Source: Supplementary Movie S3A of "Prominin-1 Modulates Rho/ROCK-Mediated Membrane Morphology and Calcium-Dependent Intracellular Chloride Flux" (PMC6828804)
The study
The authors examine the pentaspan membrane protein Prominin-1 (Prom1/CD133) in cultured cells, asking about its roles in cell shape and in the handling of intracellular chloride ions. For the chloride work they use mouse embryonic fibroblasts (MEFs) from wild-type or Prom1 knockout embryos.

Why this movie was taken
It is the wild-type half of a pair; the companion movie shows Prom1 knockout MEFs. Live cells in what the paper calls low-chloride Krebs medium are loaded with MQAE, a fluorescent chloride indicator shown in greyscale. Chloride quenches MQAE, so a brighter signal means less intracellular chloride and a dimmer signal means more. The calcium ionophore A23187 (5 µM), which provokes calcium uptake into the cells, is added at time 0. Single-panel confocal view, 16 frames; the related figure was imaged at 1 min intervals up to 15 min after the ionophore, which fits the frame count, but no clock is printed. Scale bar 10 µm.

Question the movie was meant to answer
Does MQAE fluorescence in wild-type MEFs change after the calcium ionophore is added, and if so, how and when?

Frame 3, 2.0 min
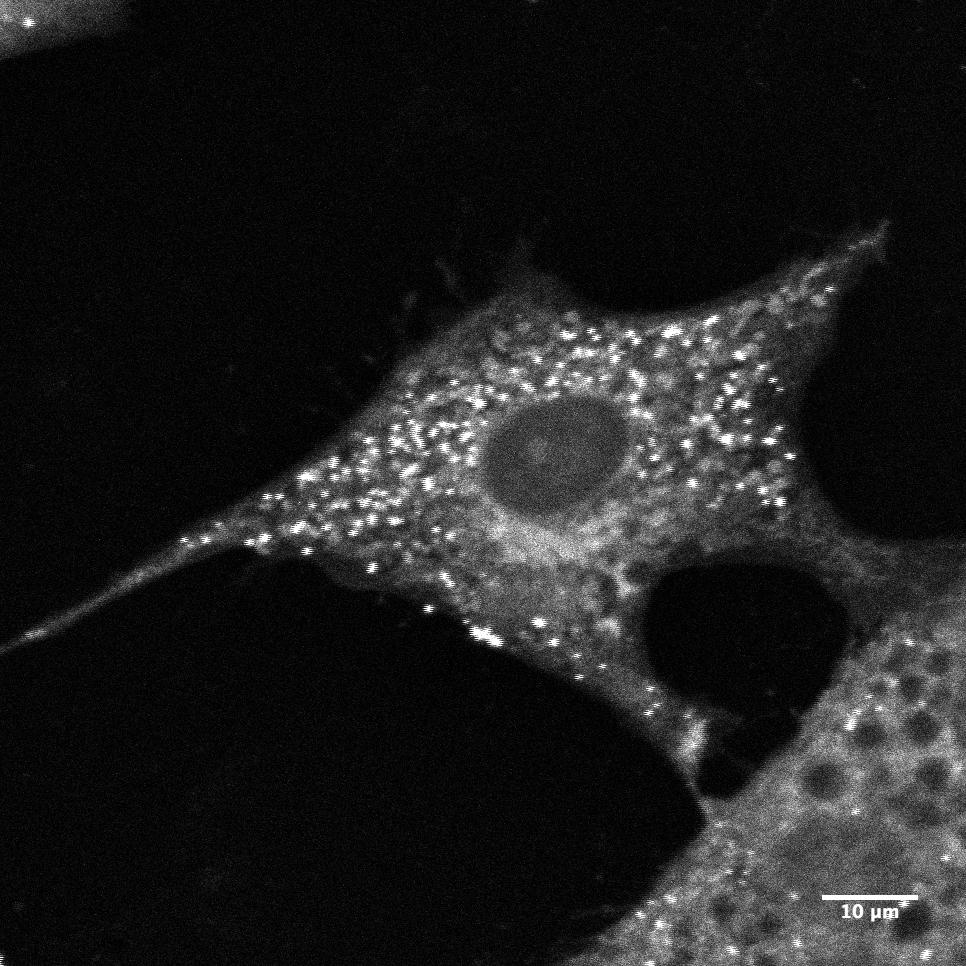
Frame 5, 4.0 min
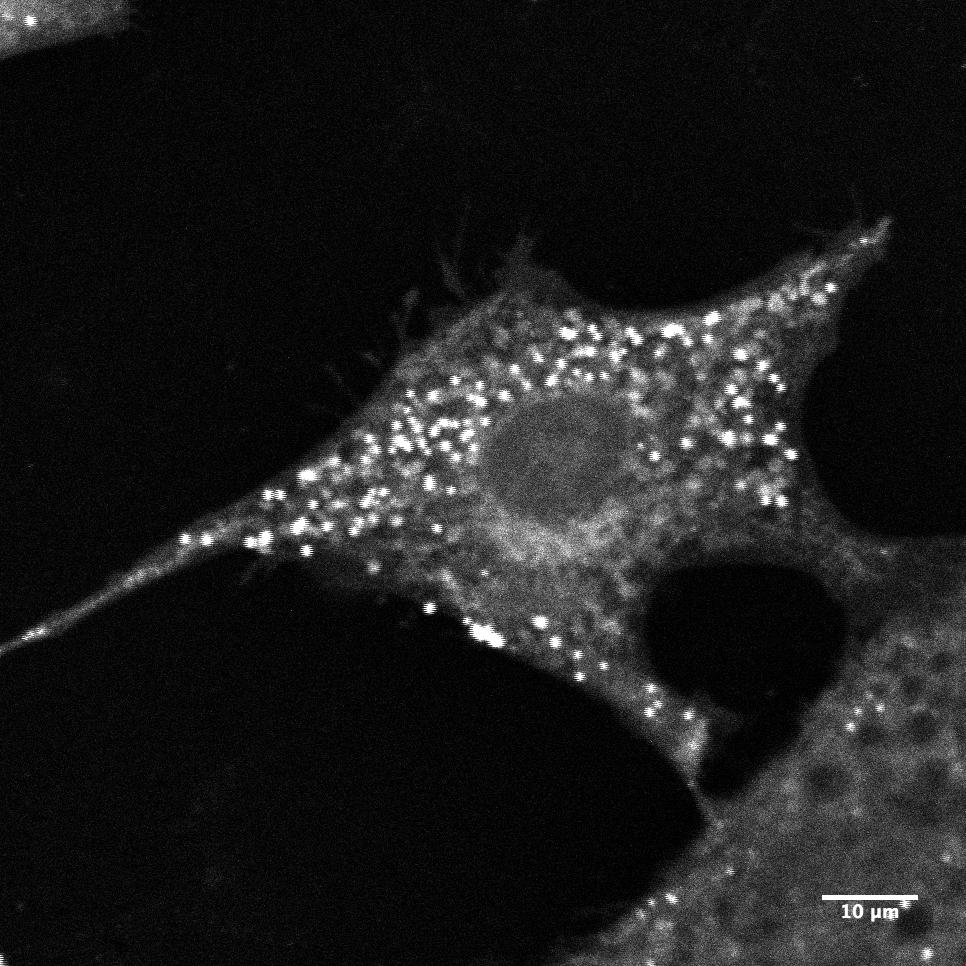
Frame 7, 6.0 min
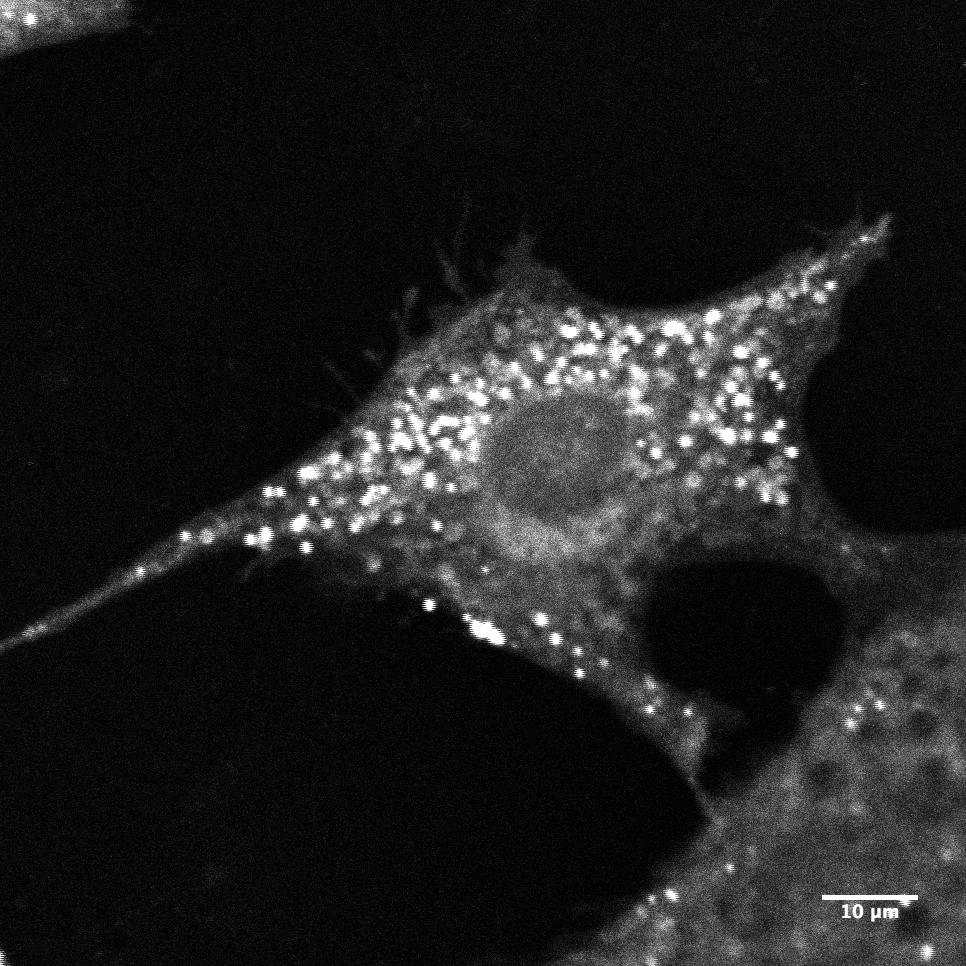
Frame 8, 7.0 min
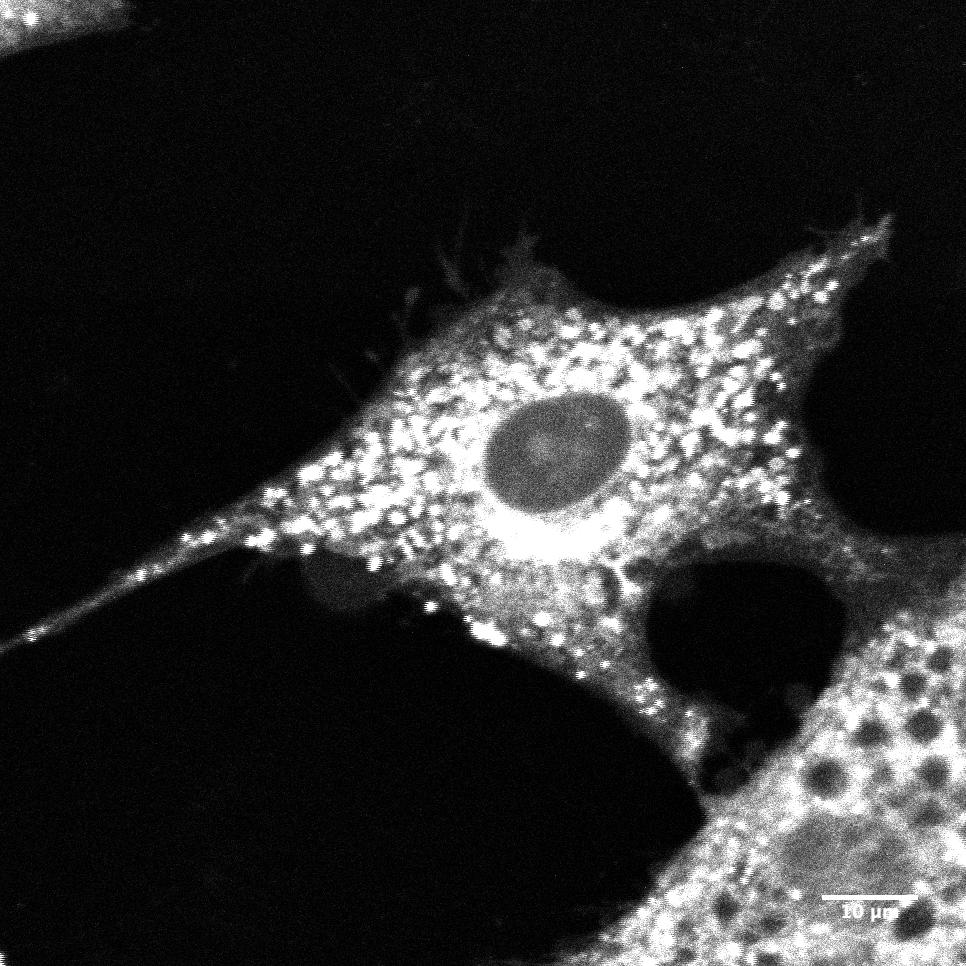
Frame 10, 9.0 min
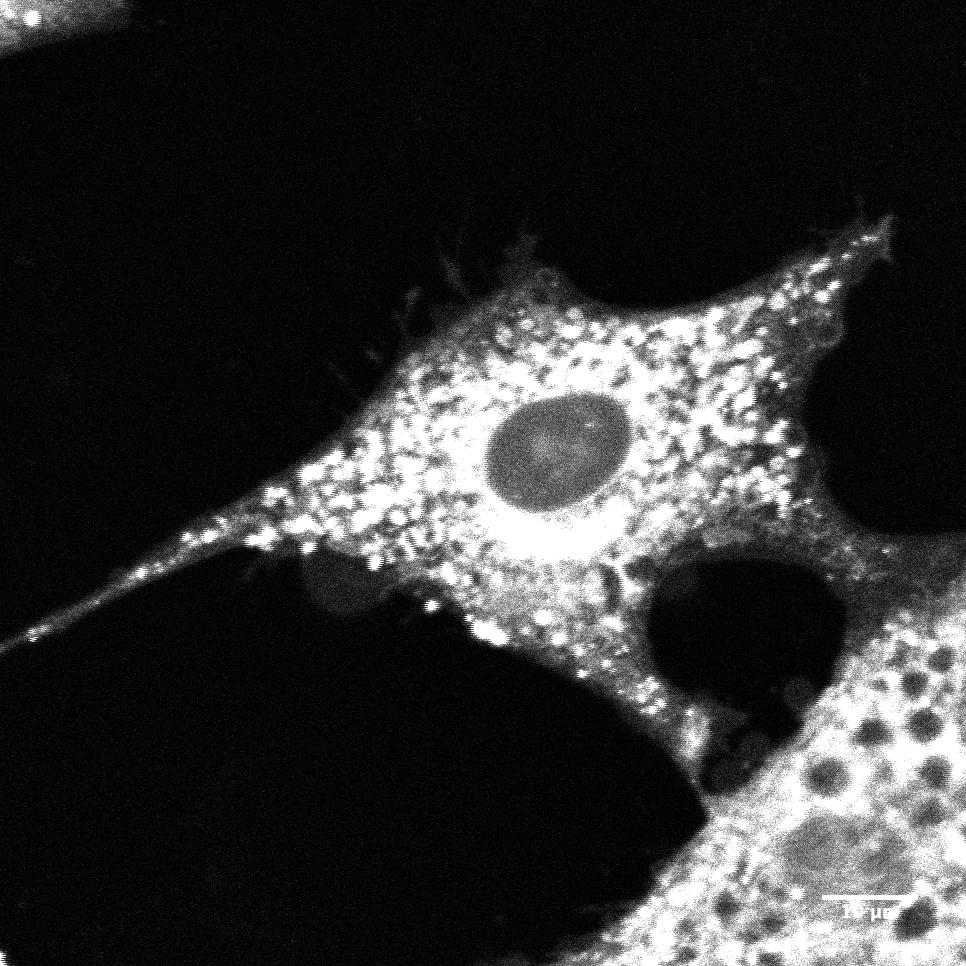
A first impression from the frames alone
Cytoplasm around the nucleus gains far more MQAE signal than the nucleus, so the main signal may not be free cytosolic chloride. Seen: frames 2 and 8 have similarly sharp nuclear borders. Between them the perinuclear cytoplasm goes from clearly graded to nearly saturated, while the nucleus rises about 1.5-fold. Saturation means the cytoplasmic gain is underestimated. Known: small ions pass nuclear pores, so a cytosolic chloride fall should unquench nuclear dye too. Inference: the response may have two parts, a slow gain shared by nucleus and cytosol, and a larger gain in ER, mitochondria or other membranes through dye gathering, organelle chloride loss or A23187 fluorescence. Averaging over the whole cell would mix them.

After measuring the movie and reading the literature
Chloride dye brightens unevenly between nucleus and cytoplasm
After a calcium ionophore, the chloride dye brightened somewhat more in cytoplasm than in the nucleus in 3 of 6 cells measured, but in this movie a focus change and an overexposed display make the gap look far bigger than it is, and what causes it was not tested.

The tests that would name a cause, namely ionophore without dye, dye without ionophore, organelle markers, unsaturated z-stacks and a dye calibration in these fibroblasts, are absent. What follows concerns the pattern; mechanism is untested.

The reader noticed that after the calcium ionophore the cytoplasm around the nucleus turns white while the nucleus stays grey. Small ions cross nuclear pores, so a fall in cytosolic chloride should brighten both.

The contrast exists in this cell but is smaller than it looks. Frames 2 and 8 are a fair, imperfect pair: nuclear edges match, thin cell edges do not. The nucleus rises 1.60-fold. The brightest cytoplasm is 98% clipped; a noise-based correction gives about 1.9-fold, almost unclipped patches 1.85 and 2.15, low-saturation tiles 1.73. The excess is about 1.1 to 1.35-fold. The neighbour shows none between those frames: nucleus 1.70, cytoplasm 1.50-1.57. In steady focus, frames 8 to 16, the nucleus rises 1.29 and cytoplasm 1.25-1.44, nearly alike. The dramatic jump at frame 8 coincides with a change of focal plane, without a detector-gain step.

Across six cells, cytoplasm gains more in three, shows no excess in one, and gains less in two that also drift in focus. In the knockout cell vesicles brighten while the nucleus stays flat or falls, though late frames are proportional. In a DMSO-treated wild-type cell the nucleus gains 1.18-fold against 1.41 for median cytoplasm, and vesicles become rings. Genotype dependence cannot be judged.

Size gives separate, conditional support. With the glial MQAE constant of 17-21 per molar (PMC8481871), the paper's roughly 5.5-fold confocal rise would need over 200 mM starting chloride, above about 136 mM in the printed bath. But this nucleus's 2.07-fold rise needs only 52-63 mM, and the plate-reader test rises less than 2-fold, so those are possible for chloride alone. The excess in the confocal curve may be focus as much as organelle signal. The plate reader also keeps a smaller knockout response, so a genotype difference is not refuted.

The paper shows the dark nucleus in Figure 5A but, in passages read, does not measure it or discuss saturation or focus. Its wild-type curve steps up when this movie refocuses; whether other cells share the field is unknown.

Verdict: a modest cytoplasmic excess in half the cells measured, exaggerated here by focus and clipping. A two-part signal is plausible, unproven, and a new case of a known kind of dye caveat.

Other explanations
1. Focus and clipping alone make the nucleus-cytoplasm gap (30%). For: plane change at 7->8; lamellae gain 3.5-5x; neighbour shows no gap; S3A frames 8->16 near proportional; S5B and S4A go the other way. Against: S3B frames 3->10 and S5A frames 1->16 lag; S5A edge radius is similar, 46 vs 44 px, though its edge slope rises 0.075->0.112, so focus is not fully excluded.
2. Uniform cytosolic chloride fall with no second part (15%). For: near-proportional late rise including the nucleus; sizes of the nuclear and plate-reader rises are possible. Against: falling nucleus in S3B, cytoplasmic excess in 3 of 6 cells; a constant unquenched organelle background would make cytoplasm gain less, not more (inference).
Within the mixed reading, untested: (a) A23187's own fluorescence in membranes (established knowledge, not retrieved in searches); (b) dye uptake or redistribution, since the Methods passage mentions adding 5 mM MQAE and no wash; (c) organelle chloride loss; (d) organelle swelling or crowding. The smaller KO rise on the same ionophore dose argues against ionophore fluorescence being the whole signal (inference).
3. Detector-gain step: not supported in S3A; laser power not excluded.

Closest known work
Nearest opened: PMC8481871 (passages), MQAE lifetime imaging in glia: K_SV 17-21 per M, self-quenching, and fluorescence or quenching by added drugs, so calibration per condition is needed. Same dye and same kind of caveat; differs in cells, lifetime readout, no A23187, and no nucleus/cytoplasm comparison in the passages read. Left as new: only the measured nucleus/cytoplasm mismatch after A23187 in 3 of 6 fibroblasts.
PMC6828804 (source, opened in passages): same data, mismatch not measured.
PMC3323644 (opening only, not opened): membrane-targeted YFP chloride sensor. PMC5487341 (opening only, not opened): A23187 tested in a calcein mitochondrial assay.
Nine searches of titles and abstracts found no MQAE nucleus-versus-cytoplasm measurement after A23187.

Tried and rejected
Otsu segmentation of the nucleus failed; fixed ellipses checked by eye used instead. The 'tail' ROI missed the cell and is ignored. Frame 1 or 7 versus 8 rejected: different planes. Free-width censored fit for the frame-8 crescent rejected at 98% clipping, though it gave the lower value (1.44x). Detector-gain step rejected for S3A only; variance/mean rises within S3B, S5A and S4A, so the test is not usable there. Drift from frame 2 on is under 3 px. Not run, no material: ionophore without dye, dye without ionophore, organelle markers, z-stacks, K_SV in these cells; cytoplasm of the S5A neighbour not measured.

